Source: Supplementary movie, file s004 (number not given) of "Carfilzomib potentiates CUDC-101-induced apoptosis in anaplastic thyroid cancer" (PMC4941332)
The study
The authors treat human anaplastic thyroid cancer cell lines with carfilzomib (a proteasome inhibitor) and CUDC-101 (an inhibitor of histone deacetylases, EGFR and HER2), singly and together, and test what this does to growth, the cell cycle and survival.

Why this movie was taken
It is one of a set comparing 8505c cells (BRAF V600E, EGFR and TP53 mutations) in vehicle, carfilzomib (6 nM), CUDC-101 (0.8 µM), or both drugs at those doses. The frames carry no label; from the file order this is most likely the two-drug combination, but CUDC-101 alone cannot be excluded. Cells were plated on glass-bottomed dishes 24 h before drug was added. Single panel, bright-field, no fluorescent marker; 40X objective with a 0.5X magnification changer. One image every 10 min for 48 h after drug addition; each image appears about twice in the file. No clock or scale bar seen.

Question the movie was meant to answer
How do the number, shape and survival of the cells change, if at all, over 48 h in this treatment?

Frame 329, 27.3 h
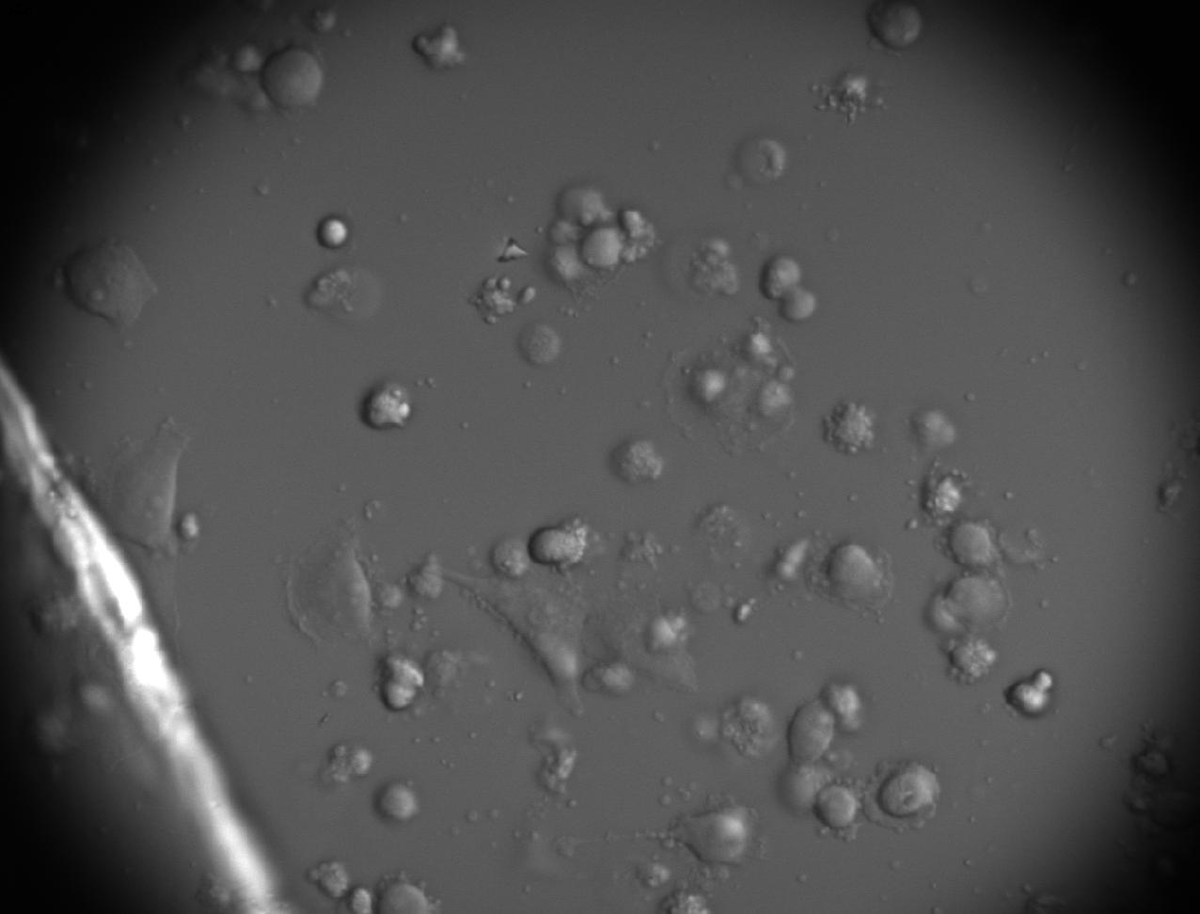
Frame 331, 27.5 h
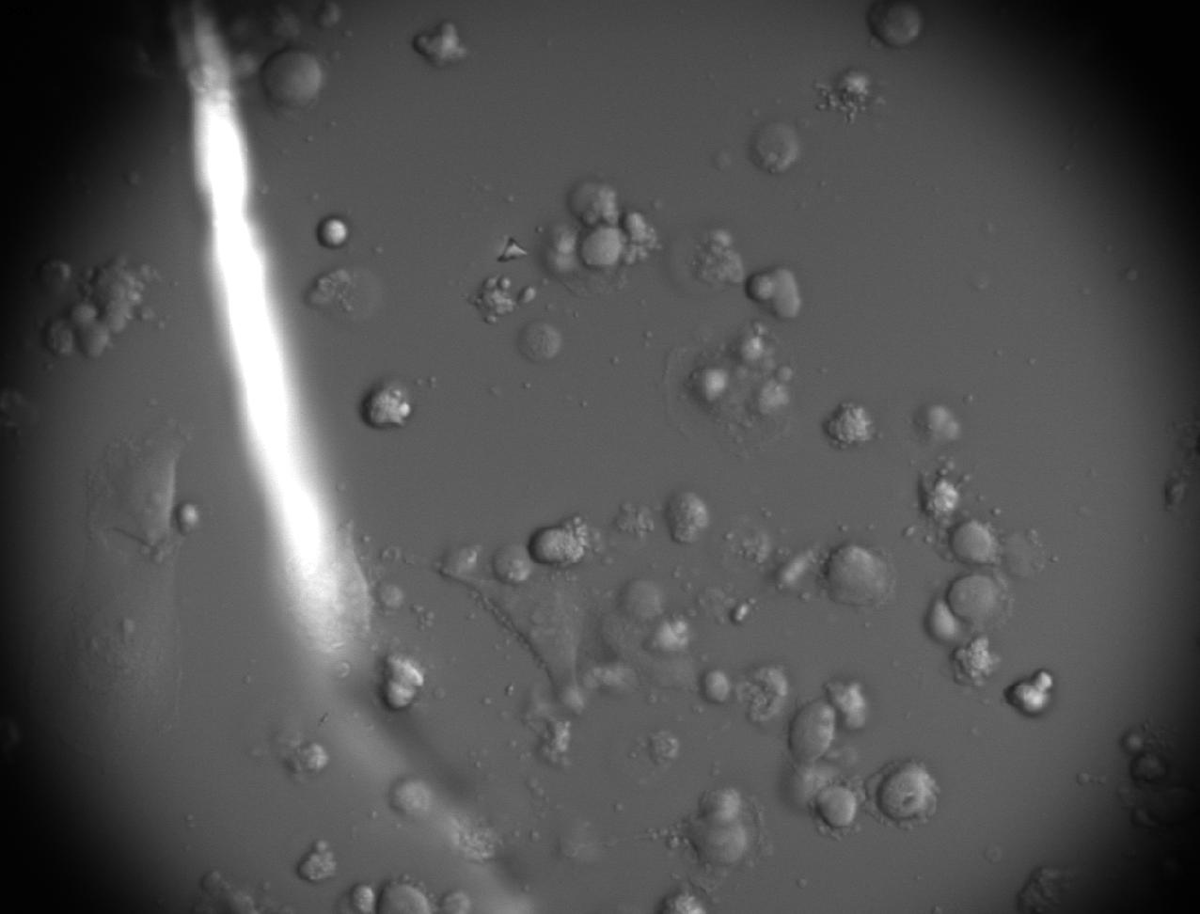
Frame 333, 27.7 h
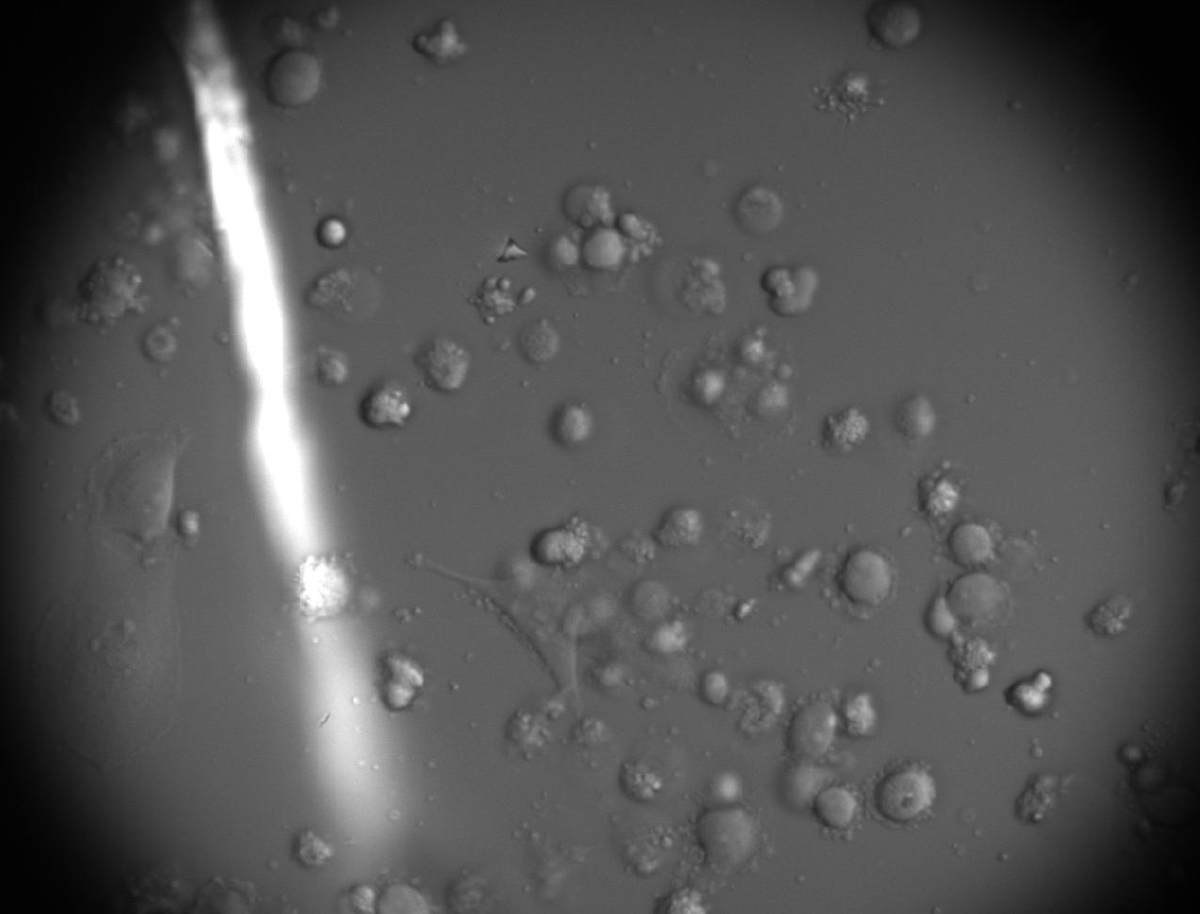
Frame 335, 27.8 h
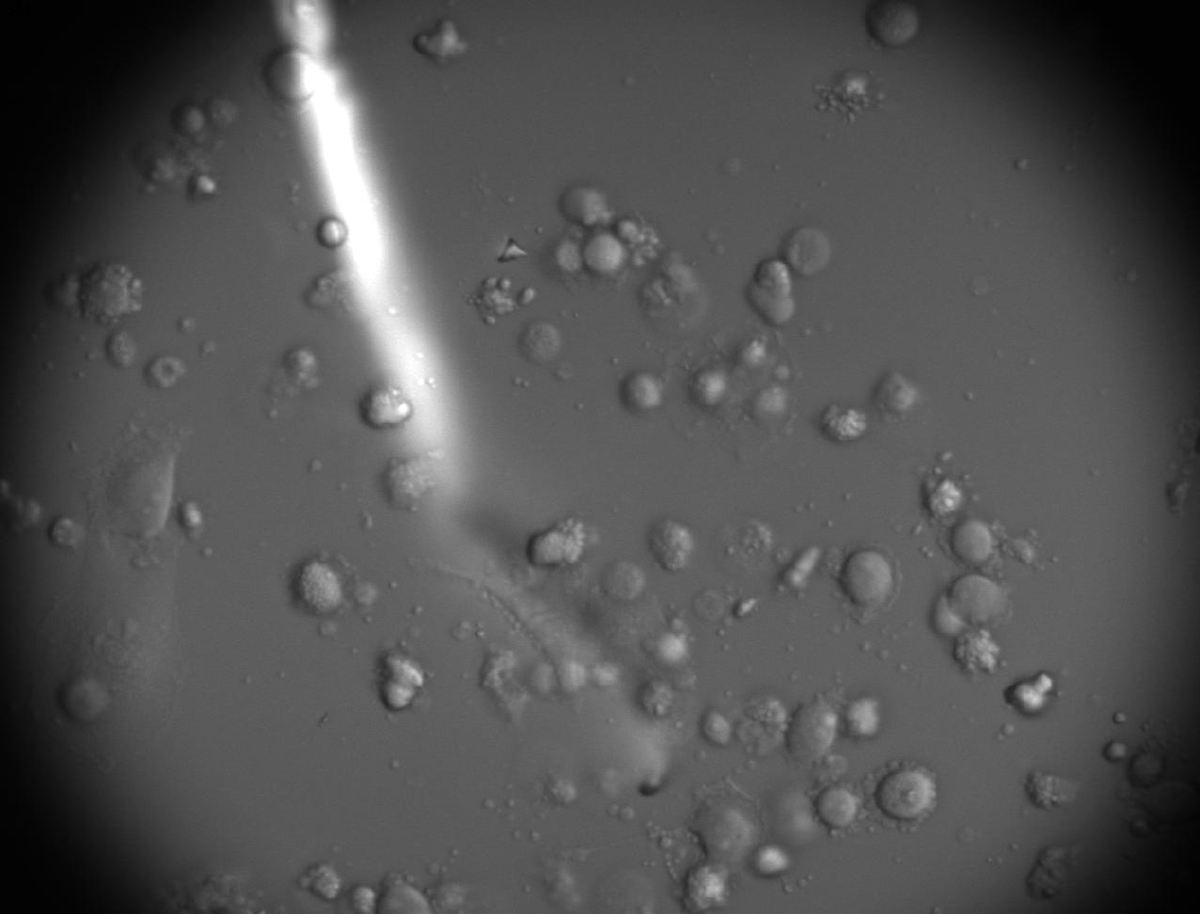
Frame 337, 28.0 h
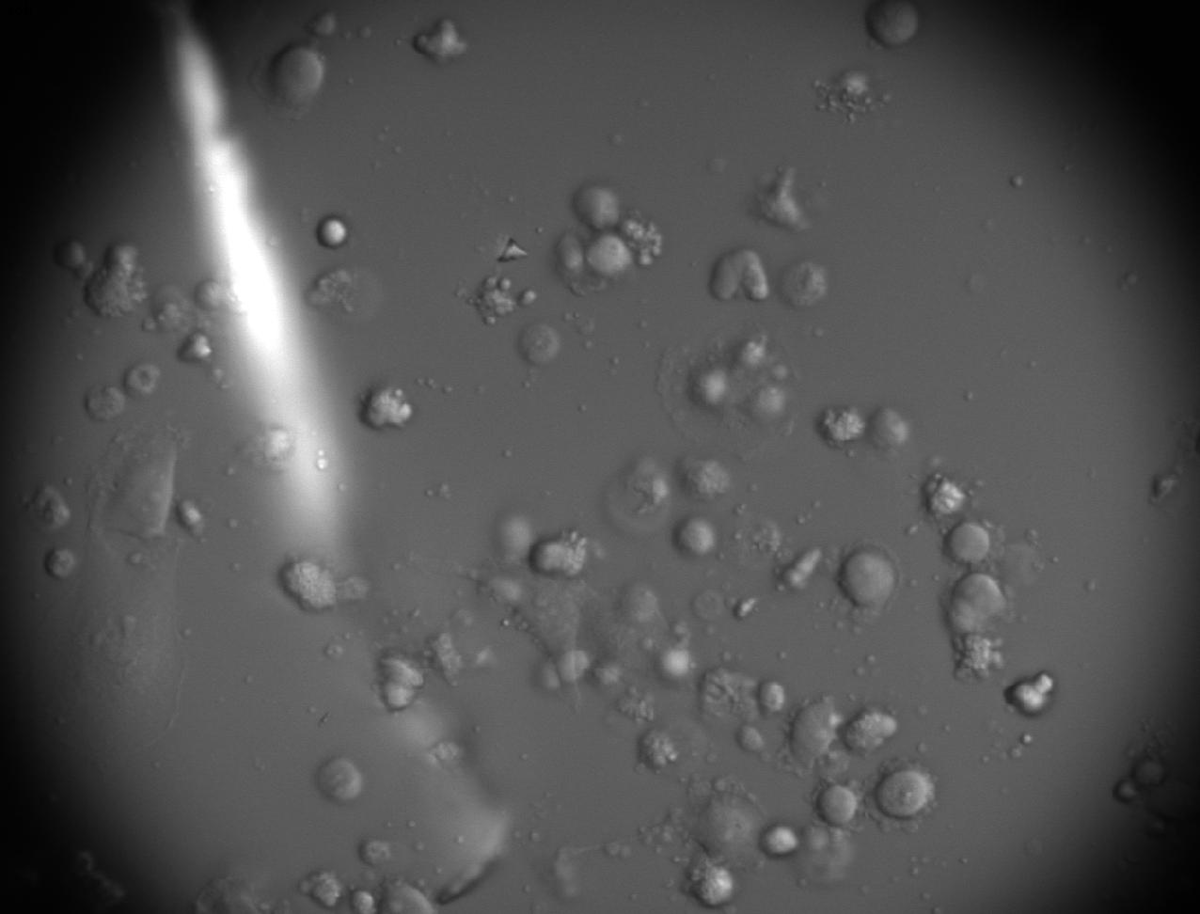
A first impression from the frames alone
A long-rounded cell among corpses revives, respreads and becomes a long, tailed, motile cell. Frames: from about 27 h to 34 h a smooth rounded body sits near the top edge where blebbed bodies had gathered. It becomes polygonal by about 34.7-36 h, flattens by 37 h, is multipolar by about 40 h, and is a slender cell with a very long tail by 43.8-46.7 h. Several hours of rounding therefore did not commit it to death, even while most of the dish was dying. Inference: it could be anastasis (recovery after apoptotic signalling began), exit from mitotic arrest without division, or simple loss and regain of adhesion. If it is a true late recovery, end-point counts of rounded cells would overstate death. Its bipolar, process-bearing shape may also reflect HDAC-inhibitor reprogramming.

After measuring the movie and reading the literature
Contracted but living cell later spreads out again
In a dish where a two-drug treatment kills most thyroid cancer cells, one cell pulled in and stayed rounded for hours without visible signs of dying, then spread again into a long-tailed cell.

What decides the cause cannot be tested here: there is no DNA marker, no caspase reporter and no adhesion readout. The claim is limited to one cell, 1 of 13 rounded cells followed from 20 h, with no clear case among 18 rounded bodies in three other movies.

The cell itself is real. Before it rounded it was a flat, crawling cell with a long tail (6.7-16 h). Between 15.8 and 17 h it pulled in, but its tail stayed attached until about 22 h. It was most nearly circular from 24.7 to 28.5 h. Viewing every frame from 249 to 360, with one hidden by a bright fibre, shows no swap of identity. Protrusions return near 29 h, a lamella by 31.4 h, a flat triangle by 37.7 h, and then a multipolar and a long-tailed cell. Rough outlines fall from about 7100 to 1500-2000 px2 and return to about 5200. These hours assume 5 min per frame; Methods say 10 min.

So rounding did not commit this cell to death, but "revives" is too strong. It showed none of the granular collapse or break-up seen in its touching neighbour. The simplest reading is a living cell that lost and regained spreading. Three observations speak for caution. Beads touch the cell and a small knob appears at frames 318-323, so some blebbing of its own is possible. It was near-spherical for about four hours in a dish where the paper reports 68.3% of cells in G2/M, so mitotic exit remains possible, although low cyclin B1 and Aurora A with high p21 fit G2 arrest better. And the fibre passed shortly before spreading began, so clearing of debris may have helped.

The late tailed shape is not evidence of reprogramming, because the cell had a tail beforehand and multipolar cells are common with CUDC-101 alone.

Most rounded cells fared badly: seven of the 12 others were corpses or gone by 35 h, one was already dense, one became a ghost and three were lost. Figure 1 shows this field as the combination. None of the figures follows single cells or counts rounded ones. Viable rounded cells that reattach are already known (PMC8124513), as is recovery after proven death signalling (PMC6170572). What remains is one unmarked example under treatment.

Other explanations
Mitotic arrest and exit without division (about 15%). For: Figure 3 shows 8505c G2/M rising from 17.3% to 68.3% with the combination; about 4 h near-circular. Against: slow contraction with a persistent tail and a polygonal phase, unlike the control divisions (two clear ones, about 1 h as bright spheres). Figure 5 shows low cyclin B1 and Aurora A with high p21 at 24 h in the combination, which fits G2 rather than mitotic arrest in the population. Chromatin untested.
Anastasis (about 8%). For: touching beads and a knob that could be its own blebs; high caspase 3/7 in the dish at 48 h (population only). Against: no collapse or fragmentation; no drug washout; no reporter, so prior caspase activity is untested.
Different cell or settling cell (about 2%). Against: every frame 249-360 viewed, one frame hidden.
Fibre sweep or focus change (about 5%). The fibre crosses at 27.5-28.2 h and the first protrusions follow within about 0.3-1 h; this timing counts against a purely internal cause. It cannot explain the contraction 11 h earlier, and it may only have cleared debris. Untested.
Drug effect on shape (separate question). Many multipolar cells occur with CUDC-101 alone, but this cell had a long tail before rounding, so its late shape is not evidence of reprogramming.

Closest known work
Nearest: PMC8124513 (opened, passages): adherent cancer lines shed viable rounded or floating cells that settle and reattach, with time-lapse. Same: rounded is not dead. Differs: untreated, mostly post-division, full detachment. What is left as new: one example under two drugs, without division seen.
PMC6170572 (opened, passages): anastasis review; cells that shrank, blebbed and activated caspase recovered after washout. Differs: no proven death hallmark and no washout here.
PMC4496203 (opened, passages): CUDC-101 in anaplastic thyroid cancer; G2/M accumulation, caspase activity, reduced migration. Differs: no single-cell re-spreading found.
PMC10313691 and PMC5029634 (abstracts only): lineage-proven survival after caspase activation; mixed single-cell fates after cisplatin.

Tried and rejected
Against a general claim: of 12 other rounded cells at frame 241, seven (A, H, I, J, K, L, M) were granular corpses or gone by frame 421, D was already dense, C, E and G could not be followed, and F swelled and flattened into a fading ghost with a visible nucleus (necrosis inferred).
Left-edge late cell: a flat cell rounds near 39.7 h and stays a ball, while a separate spindle cell arrives and carries it. Not a revival.
Central survivor: changes shape from 25 h and is round at 48 h; no recovery seen.
Failed measurements: automatic outlines and drift matching on debris (weak matches, not used). Drift was therefore judged by eye only.
Doubled or interpolated frames: rejected by the noise test.

